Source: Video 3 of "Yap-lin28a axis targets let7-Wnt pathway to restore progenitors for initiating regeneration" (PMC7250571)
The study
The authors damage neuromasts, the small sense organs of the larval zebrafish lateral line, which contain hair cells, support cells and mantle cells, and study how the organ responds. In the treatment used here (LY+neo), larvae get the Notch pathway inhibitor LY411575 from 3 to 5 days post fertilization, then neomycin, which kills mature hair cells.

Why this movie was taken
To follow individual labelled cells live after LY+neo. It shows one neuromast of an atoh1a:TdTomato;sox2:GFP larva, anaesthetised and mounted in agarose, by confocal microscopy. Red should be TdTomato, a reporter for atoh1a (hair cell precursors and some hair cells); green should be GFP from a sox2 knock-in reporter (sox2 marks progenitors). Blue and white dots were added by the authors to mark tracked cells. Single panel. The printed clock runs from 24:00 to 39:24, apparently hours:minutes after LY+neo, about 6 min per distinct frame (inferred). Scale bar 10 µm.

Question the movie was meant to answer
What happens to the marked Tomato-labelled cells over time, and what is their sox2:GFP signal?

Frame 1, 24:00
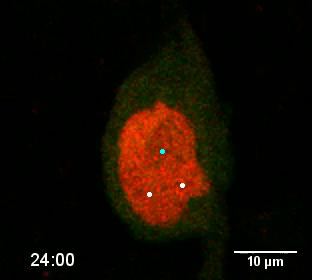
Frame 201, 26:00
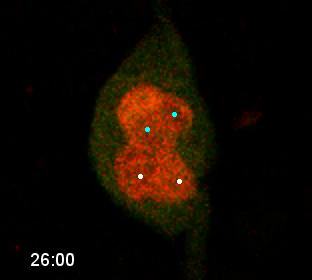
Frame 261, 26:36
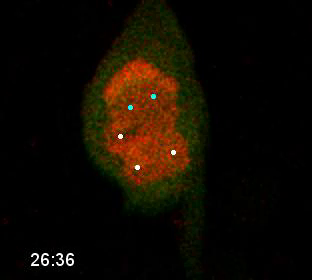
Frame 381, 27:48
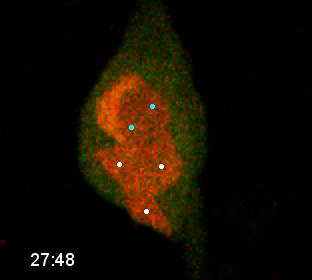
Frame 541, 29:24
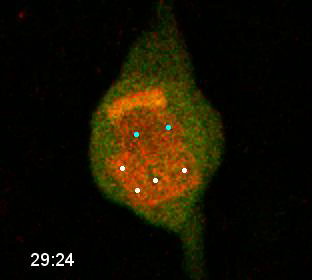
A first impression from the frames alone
One atoh1a-reporter cluster yields a dim central pair and four cells that disperse around it and keep sox2:GFP after dividing. Seen: one blue-marked cell becomes two adjacent sisters that fade. Two white-marked cells become four that spread around the sisters and keep TdTomato with sox2:GFP, at a roughly constant ratio to TdTomato-negative tissue. Established: a dividing atoh1a-positive precursor normally gives two hair cells. Inference: some atoh1a-history cells leave the hair cell route and refill the support population after LY+neo. An alternative is that the white cells switched the reporter on only weakly during Notch block and were never committed. The fate split comes from signal loss in the blue pair, not from a sox2 gain in the white cells.

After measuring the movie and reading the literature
Sister hair cells go dim; neighbours stay green
In one damaged fish sense organ, one red-labelled cell made two central cells that lost both fluorescent labels while two red neighbours made four that stayed about as green as the tissue around them; the authors already report this split, and whether the neighbours also gained a little green cannot be settled from this movie.

What cannot be tested comes first: there is one neuromast, no marker of hair or support cells, no single-colour control, nothing before 24 h, and no other movie with this reporter pair.

A neuromast stripped of hair cells and most support cells must rebuild both. The authors propose that atoh1a-positive hair cell precursors turn sox2 back on. The first reader saw the split in this movie as loss in one lineage, not gain in the other.

The divisions hold: three of three changes in the marks fit cell shape. Identity afterwards rests on the authors' dots. The blue sisters stay together as two outlined dark discs. The four white cells spread over about 95-140 degrees of one side, not all round.

At 24-26 h three of three founders have similar GFP, 1.09-1.23 times TdTomato-negative tissue. At the end two of two blue cells lie at 0.45-0.51 and four of four white at 1.07-1.19. They part from about 27 h. Blue loss survives every reference and correction. The flat white ratio does not. Red debris reads about 9% green; if that much red leaks, founders' green was overstated, and white rises from about 0.81-0.89 to 1.09-1.10 while blue falls from 0.90-0.98 to 0.44. Loss is then still the larger part, but a modest white gain is allowed. White TdTomato also about halves, consistent with dilution or decay.

The ring looks far greener late, but whole-tissue green jumps near 25:00, at 27:00 and 29:00, together 1.66-fold of a 1.85-fold rise. These look like settings or focus changes (inference). The 24 h and 39 h panels in Fig. 5-S1B therefore cannot alone prove sox2 gain. Real recovery may contribute, since fixed sox2+ counts about double from 24 to 48 h.

None of this refutes the paper. Fixed Tomato+sox2+ cells appear by 12 h, and Tomato+ support and mantle cells at 48 h. The paper itself asks for Cre/loxP tracing. Whether the white cells were ever committed is open: central support cells already carry atoh1a transcripts, and a few sox2+ cells survive LY+neo. A fourth bright TdTomato cell was left unmarked.

The finding is the paper's own, with a small caveat about how it was measured. A constant-setting, single-colour-controlled repeat starting before 12 h, with an inducible atoh1a trace, would decide it.

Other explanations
(1) Committed precursors gained sox2 and reverted (authors). For: LY leaves many Tomato+sox2- and few sox2+ cells; Tomato+sox2+ appear by 12 h; leak-corrected modest white gain. Against: 24 h is too late to see the start, and the blue founder has the same GFP as the white ones. 40%.
(2) White cells were never committed: weak or transient atoh1a reporter in support-like cells, long-lived TdTomato. For: non-cycling central support cells express atoh1a; a few sox2+ cells survive LY+neo; TdTomato halves. Against: white TdTomato starts as high as blue (net 119 and 121 against 110). 40%.
(3) White cells are late hair cell precursors. For: filming ends about 10 h after the last division. Against: blue and white part within about 1-3 h of the blue division; Tomato+ support and mantle cells are counted at 48 h. 20%. (1-3 concern what the white cells are and sum to 100%.)
(4) Separate question: blue dimming is optical. For: red and green fall together. Against: two sharply outlined discs while neighbours stay bright. 10%.
(5) Separate question: tissue-wide sox2 recovery plus steps. For: fixed counts rise; steps explain 1.66 of 1.85-fold, leaving some rise. Cannot be excluded; steps being settings or focus changes is my inference.

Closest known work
Nearest: PMC7250571 (source, opened): same movie, divisions and fates. Left as new: only the measured traces, i.e. equal start, blue loss, stepped green scale. PMC6363392 (opened, passages): scRNA-seq, sox2 down in differentiated hair cells, atoh1a in non-cycling central support cells; accounts for blue loss and a primed white cell; no LY+neo lineage. PMC5903862 (opened, passages): tracked clones after laser injury, sustentacular cells give sustentacular, hair and mantle cells, Sox2:GFP marks support cells; no atoh1a history. PMC6433462 (opened, passages): support populations replenish one another and differ in Notch response; no atoh1a reversion in passages read. PMC6138952 (abstract only): Atoh1+ gut cells contribute to stem cells after damage; analogy. No later zebrafish atoh1a lineage trace found in my searches.

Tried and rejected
Claim that white cells show no gain: withdrawn after the leak test. Thin-rim reference suggesting 1.6 to 2.0: not reproduced with four inner masks, but those were not leak-corrected. Absolute GFP rise as sox2 gain: mostly whole-field steps. R/G as a fate readout: same curve in both lineages. Positive control: the measure sees the dimming pair and the bright crescent; the crescent's green may itself be partly leak. Video 2 TdTomato (about 160-180 to 6 h after division) against faster blue loss here: different genotype and settings, only suggestive.

